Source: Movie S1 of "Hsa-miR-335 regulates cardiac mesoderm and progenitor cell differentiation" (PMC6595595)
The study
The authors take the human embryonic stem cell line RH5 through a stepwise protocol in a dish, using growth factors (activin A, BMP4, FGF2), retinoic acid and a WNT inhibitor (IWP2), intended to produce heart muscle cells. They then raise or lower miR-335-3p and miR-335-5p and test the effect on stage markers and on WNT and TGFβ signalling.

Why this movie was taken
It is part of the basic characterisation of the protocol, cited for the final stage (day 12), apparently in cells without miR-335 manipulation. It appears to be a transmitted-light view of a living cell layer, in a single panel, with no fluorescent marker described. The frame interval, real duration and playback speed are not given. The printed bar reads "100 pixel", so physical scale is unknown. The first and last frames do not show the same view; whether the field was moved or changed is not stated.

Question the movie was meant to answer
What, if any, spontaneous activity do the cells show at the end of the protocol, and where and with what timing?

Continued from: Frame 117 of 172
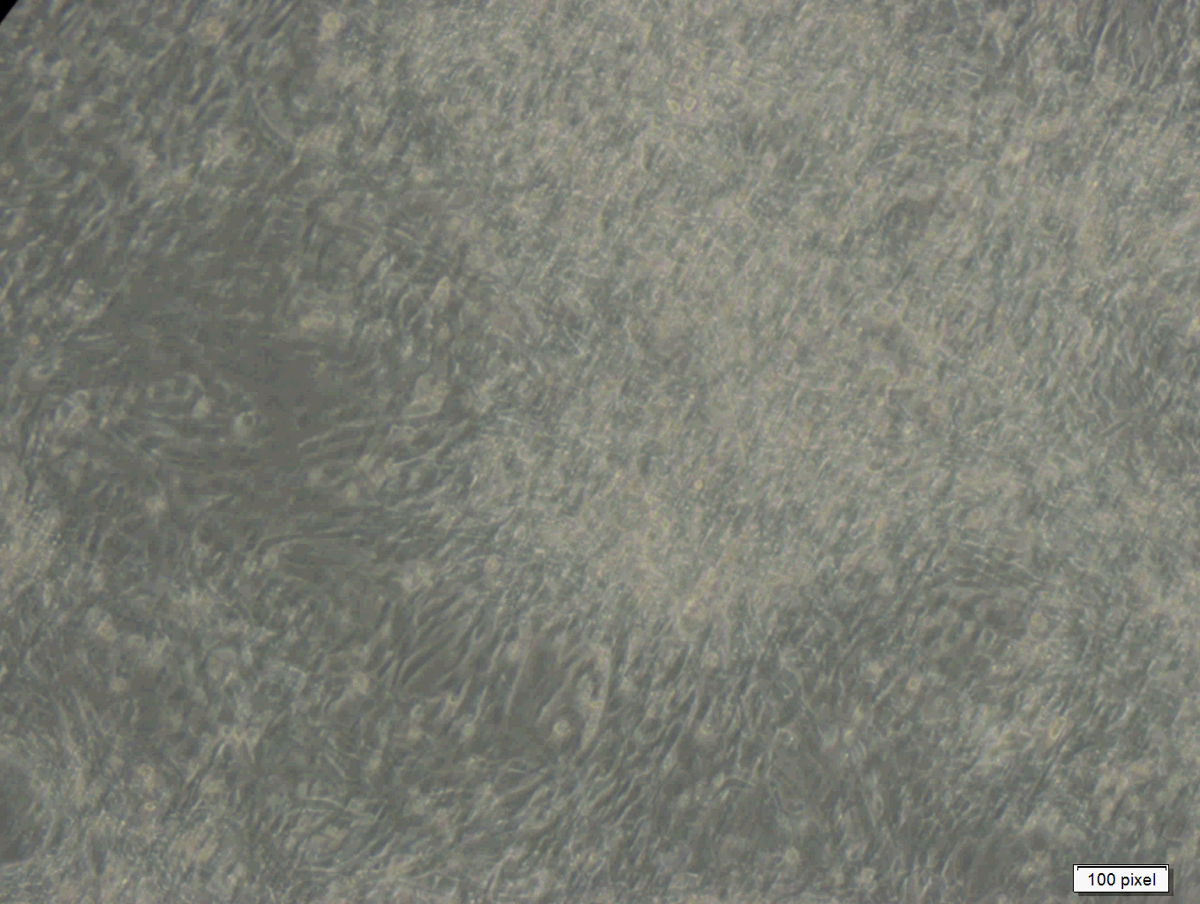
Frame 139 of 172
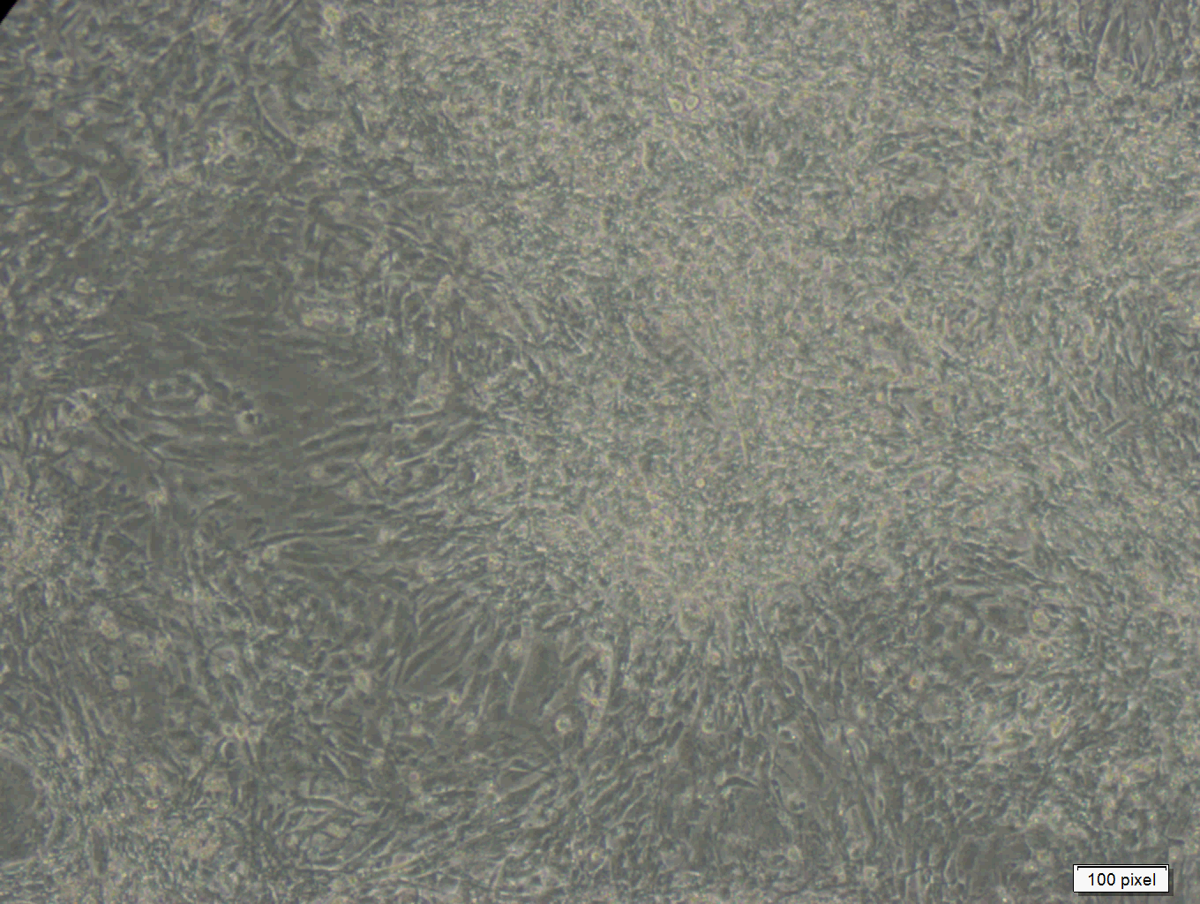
This sheet also beats, now that the view has settled, but it skips a beat. Its cells snap inward from frame 119, peak at frames 120–121, are more than halfway back by frame 124 and rest from about frame 128. They converge on two centres inside the dense tissue, by up to about a fortieth of the printed bar's length. The round cells beside the thin region and the elongated cells running into the sheet's edge scarcely move, so the pull dies out at the margin.

No second contraction of the sheet follows by the current frame, although the earlier tissue would have beaten again. Instead, at frames 131–133 the side of the sheet away from the thin region is drawn slightly outward and then eases back by about frame 138. That is what a contraction in the tissue beyond would do, stretching a sheet that does not itself fire. The neighbour thus pulls about 12 frames after the sheet's beat, close to the earlier rhythm. The sheet may have failed to catch that impulse, or may follow a slower pacemaker of its own.

The marginal cells stay aligned near the sheet and point in mixed directions farther out; steady, non-muscle tension could maintain that border.

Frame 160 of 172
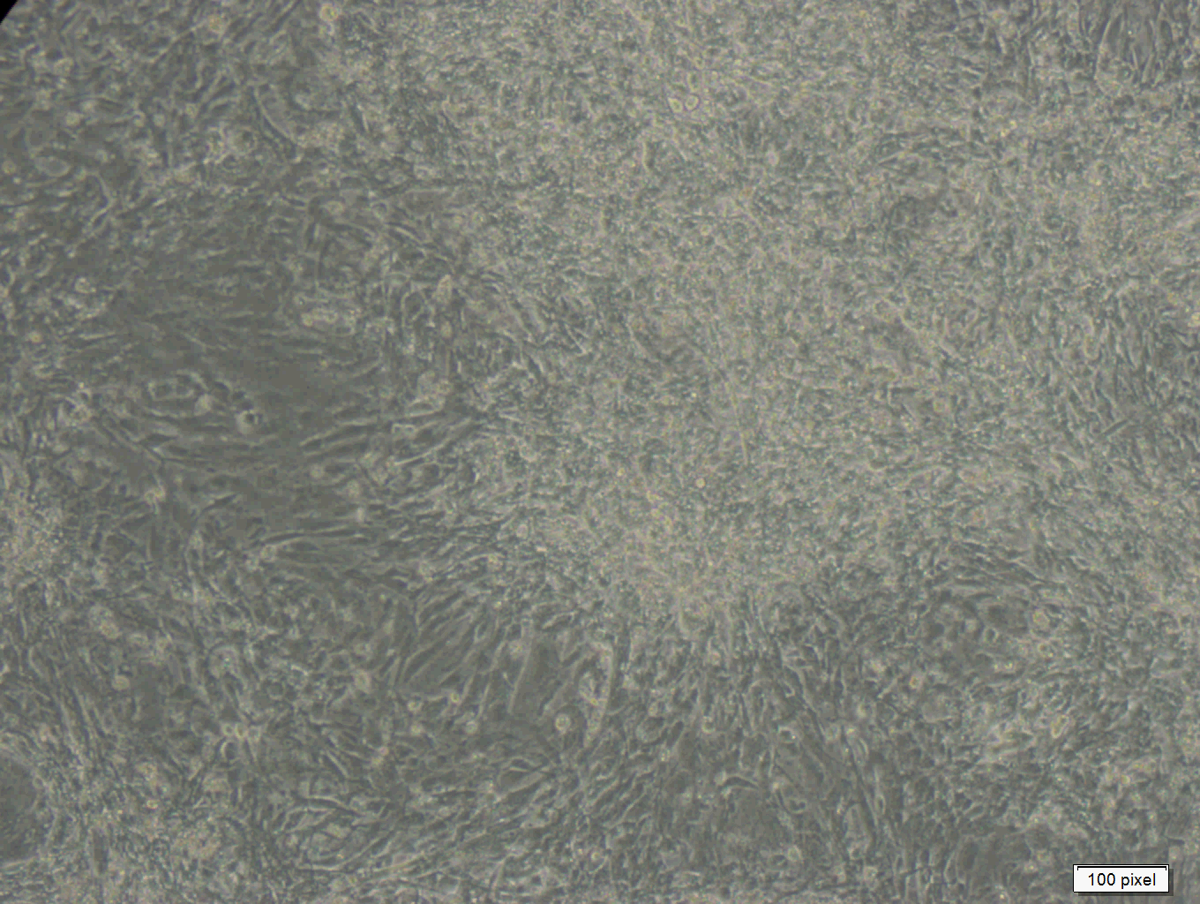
The sheet beats a second time, about 25 frames after the first, or twice the rhythm of the earlier tissue. Its cells start inward at frame 144, peak at frame 146, are about halfway back by frame 149 and rest from about frame 153. The centres, direction and strength match the first beat, and the round and elongated cells of the margin again stay almost still. The neighbouring tissue beyond the far side pulls during this beat too, then once more on its own at frames 157–158, when the sheet is only stretched slightly outward.

So the neighbour contracts about every 12 to 13 frames while the sheet answers every second time. This is the pattern of two-to-one conduction: an impulse reaches the sheet while it is still refractory, or is too weak to excite it, and the next one gets through. A step from thin to thick tissue can cause such a failure, because few upstream cells must supply current to many (source-sink mismatch, described in scarred heart muscle [PMC5874259]), and poor gap-junction coupling could do the same. Those causes are guesses, and a separate pacemaker running at half the rate is not excluded. The unchanged alignment of the margin fits steady tension balanced by adhesion.

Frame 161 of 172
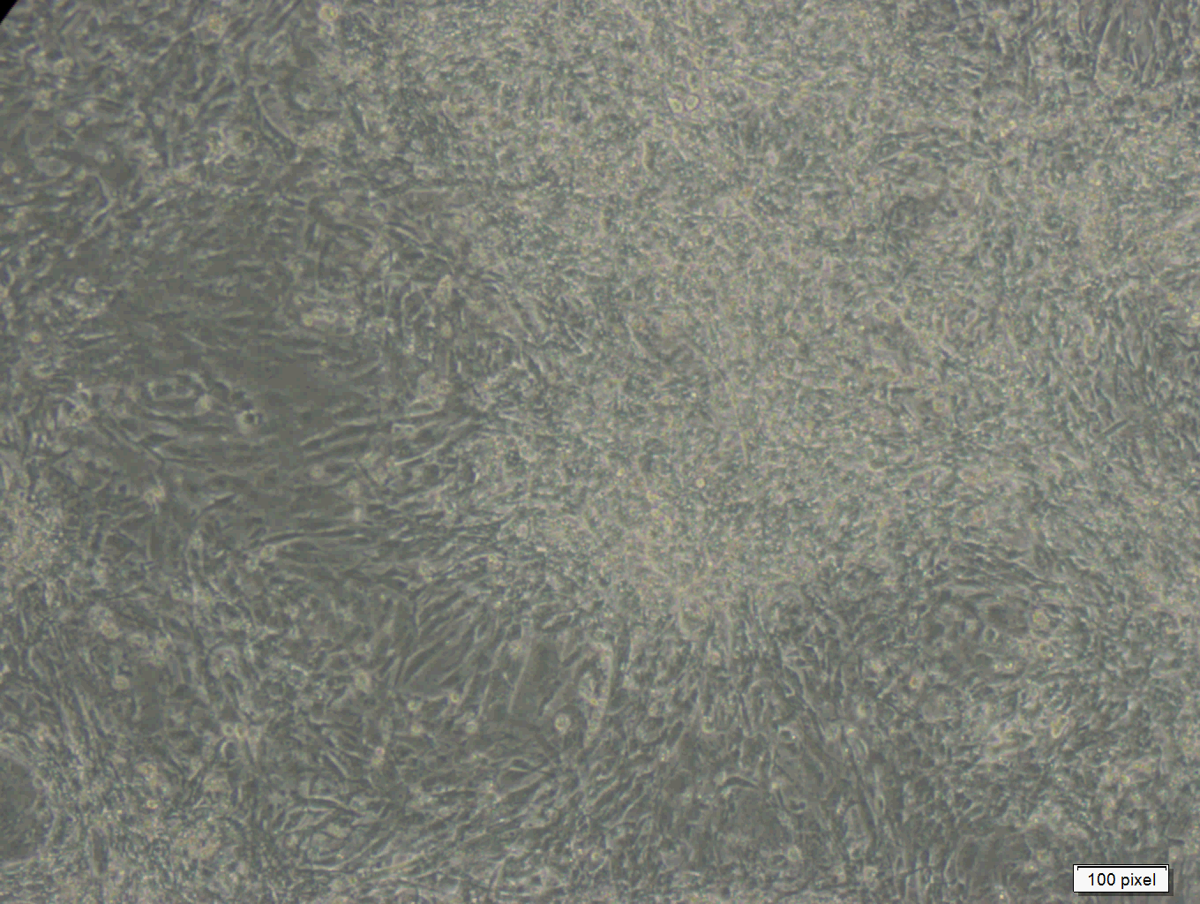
The sheet and its margin do not contract over this single frame. The spread cells of the thin region, the round cell containing a dark inclusion beside them, and the elongated cells running into the sheet's edge all keep their positions and spacing. Only the sharpness of their outlines changes, gaining fine detail in aligned cells, flat cells and loosely attached round cells alike.

A contraction should pull hardest near the shortening cells and fade with distance, so sharpening this widespread without displacement is better explained by image refresh or focus than by calcium-triggered shortening. The sheet is probably in its long rest, with cytosolic calcium low. Its last beat began about 17 frames ago, and it has already let one pull from its neighbour pass without answering.

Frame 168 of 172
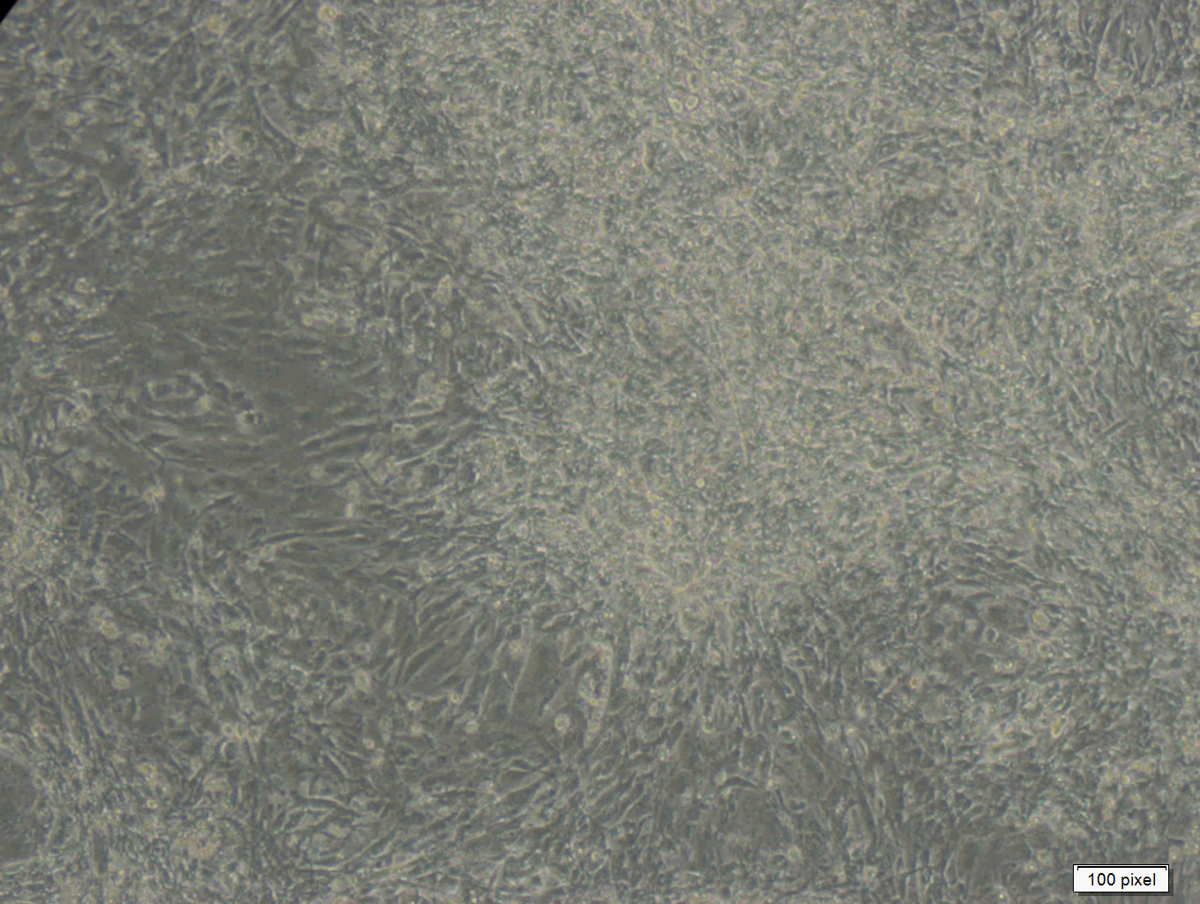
The sheet stays at rest through these frames. The cells around its two contraction centres, the round cell with the dark inclusion and the elongated cells running into its edge keep their positions, and only fine outline detail varies.

This rest now extends beyond the 12-frame cycle of the earlier tissue, but it is not silence. The sheet's two beats were about 25 frames apart, and the current frame comes about 24 frames after the second began, so a third should follow almost at once. A long quiet interval would let sodium and calcium channels recover fully from inactivation, which could explain why the sheet responds to one neighbouring contraction after failing at the one before; no voltage or calcium is imaged to test that. The margin's unchanged shape remains consistent with steady tension balanced by adhesion.

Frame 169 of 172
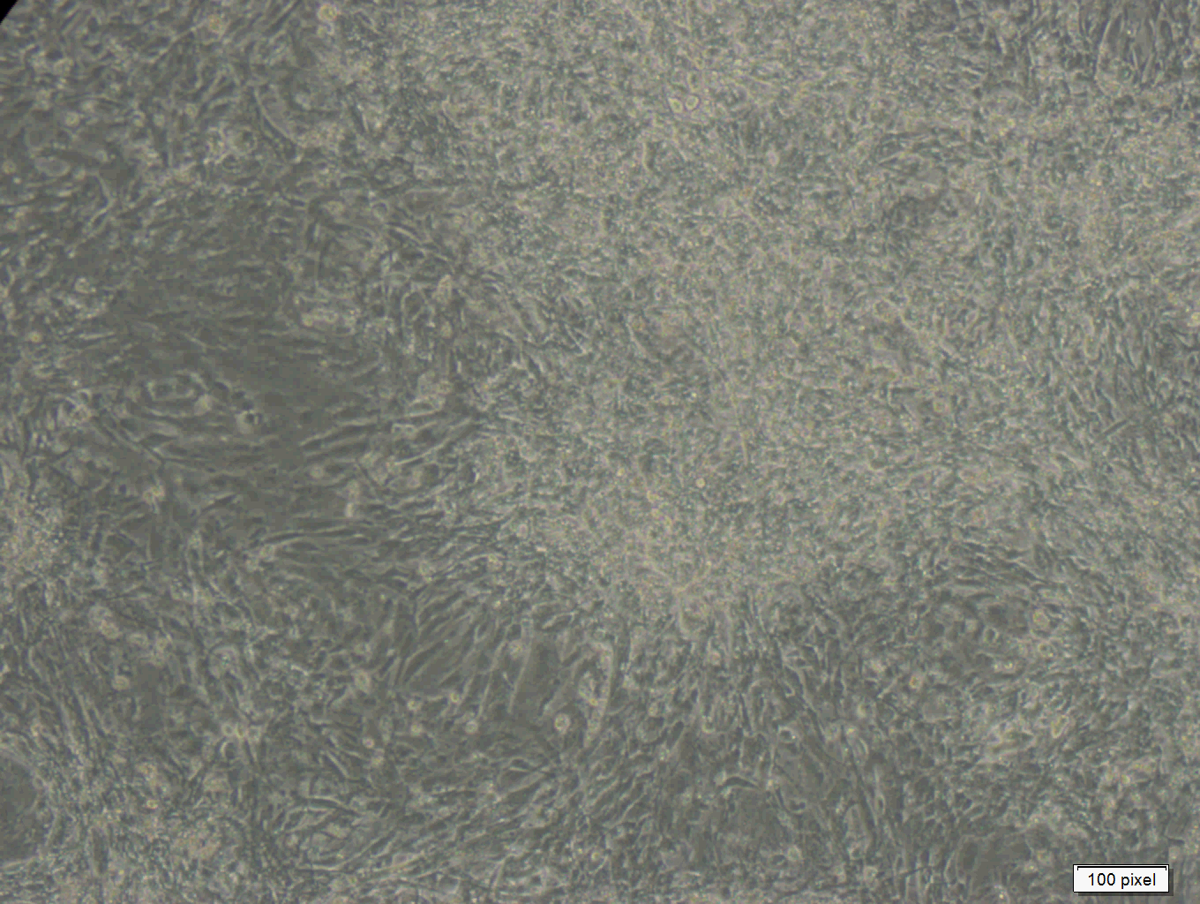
The next beat is beginning at the far side of the sheet. In this one frame, cells along the border away from the thin region are pulled outward, toward tissue at and beyond that border that has started to shorten, while cells around the sheet's nearer contraction centre have hardly moved. The round cell with the dark inclusion and the elongated cells of the margin hold still. Fine outline detail also returns everywhere, as at frame 161; that part is better explained by the compressed image being refreshed, because it comes without a pull.

The neighbour has now pulled about 12 frames after its last lone contraction, keeping its pace. Movement that starts at the far border before the sheet's own centre fits excitation entering from that side through coupled cardiomyocytes, although the passive tug of the neighbour accounts for some of the displacement. Since the sheet let the previous one pass, this is the contraction it would be expected to answer.

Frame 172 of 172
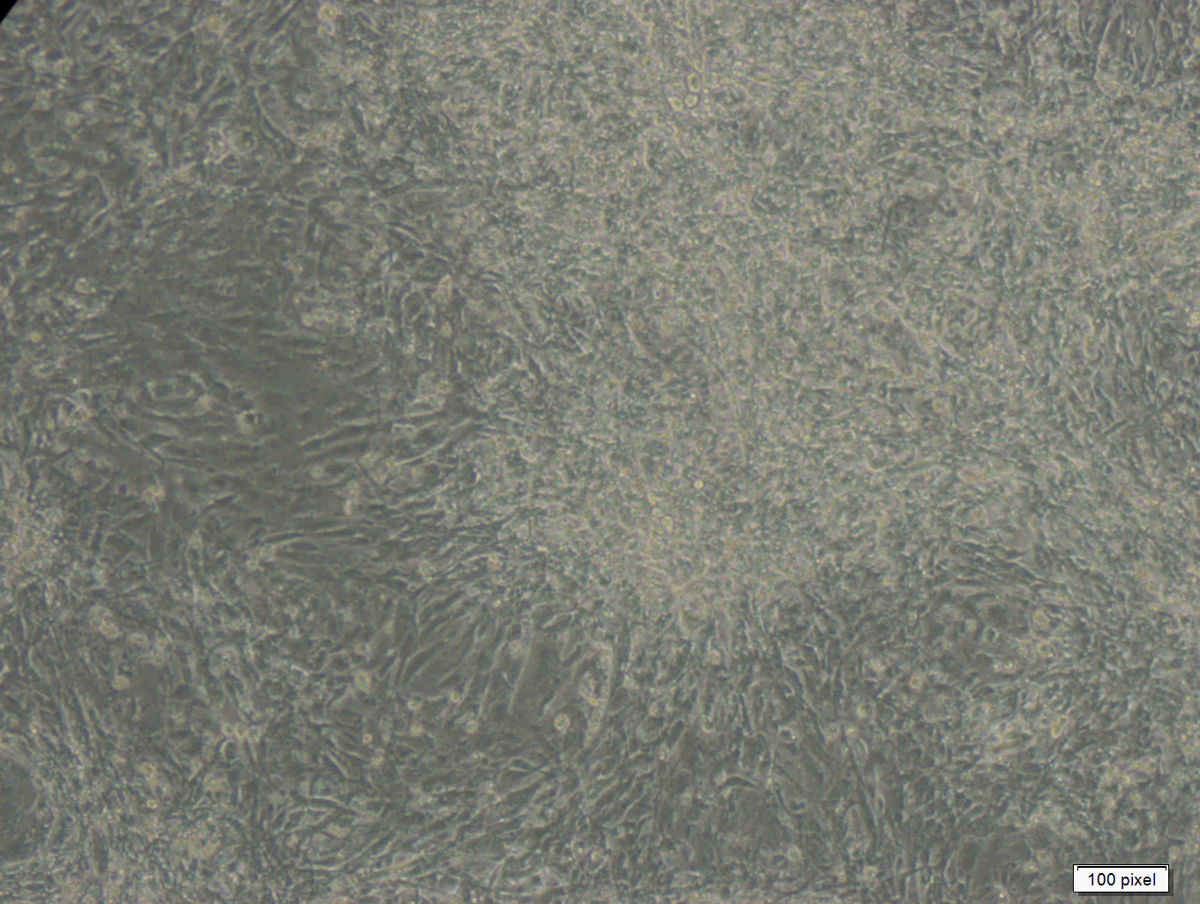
The sheet beats a third time before the movie ends. Its cells snap inward at frame 170, one frame after the far border moved, peak at frame 171 and have just begun to ease back in the last frame. The small round cell and the paired round cells shift with the tissue around the two contraction centres, as in the earlier beats, while the round cell with the dark inclusion and the rest of the margin stay still.

The beat starts about 25 frames after the second, as that one followed the first, so the sheet keeps a steady rhythm at half the pace of its neighbour. Overall, dense tissue in every area watched for long enough contracts spontaneously, about every 12 to 13 frames in the connected tissue seen first and about every 25 in this sheet. That fits broad, self-pacing and coupled muscle with thinner, mostly passive regions between, and an impulse that reaches this sheet only every second time. Calcium or voltage imaging across its far border could show whether conduction fails there or a second pacemaker is at work, and sarcomere staining would confirm the muscle. Without a frame interval, no beat rate follows.

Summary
Human embryonic stem cells taken through this protocol formed a confluent, uneven layer: dense, probably multilayered sheets, thinner patches of spread cells, and streams of elongated cells between them. The dense tissue contracts spontaneously in all three areas that were held still. In the first (frames 1–48), beats begin near frames 4–5, 16–17, 29 and 41; in the second (about frames 61–111), near 65, 78, 90 and 103. In the third (about frames 118–172), the central sheet beats only near frames 119, 144 and 170. Shortening takes one or two frames, recoil to near rest about six or seven. In coupled cardiomyocytes, such cycles come from self-paced depolarisation, calcium release and sarcomere shortening, then calcium reuptake and relaxation; none of these steps was imaged here.

The field was moved at about frames 49–60 and 112–118, so the views show different tissue, not development. The first two areas join: recoil seen at frames 56–57 includes a contraction centre from the first view and centres of the second.

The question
The cells beat, rhythmically and without any stimulus described. Beating occupies the dense tissue, where cells converge on several centres, the fastest by about a twentieth of the printed bar's length in the first view, a thirtieth in the second and a fortieth in the third. Thinner patches, refractile clusters and the margin of the last sheet move little or not at all. In the first two areas the interval is 12 to 13 frames and nearly constant, and the last beat of one and the first of the other are two intervals apart. The last sheet beats about every 25 frames. The frame interval is unknown, so no beat rate can be given, and movement alone does not prove cardiac identity.

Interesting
1. The last sheet seems to answer every second beat of its neighbour. Tissue beyond its far side pulls near frames 119, 131, 144, 157 and 169, but the sheet contracts only near 119, 144 and 170, and is merely stretched outward at 131 and 157. Two-to-one conduction block is the likeliest cause, from refractoriness, weak coupling or a step in tissue thickness; a separate, slower pacemaker is possible. Confidence in the timing is good, in the cause low. Voltage or calcium mapping across that border while pacing at different rates would decide.

2. Beats start at one side. In the second area one border leads the opposite side by about a frame, and in the first the narrow strip between thinner patches lags by a fraction of a frame, in every beat. This suggests excitation spreading from a pacemaker outside the field. Confidence is moderate, because mechanical lag can mimic conduction and one frame is the limit of timing. Faster optical mapping would test it.

3. Beating tissue contains quiet islands, and elongated cells align with the edge of the last sheet without visibly moving when it beats. They may be non-muscle cells, firmly attached cells, or places where pulls cancel. Troponin T, vimentin and connexin 43 staining of the filmed area, with traction microscopy, would separate these.

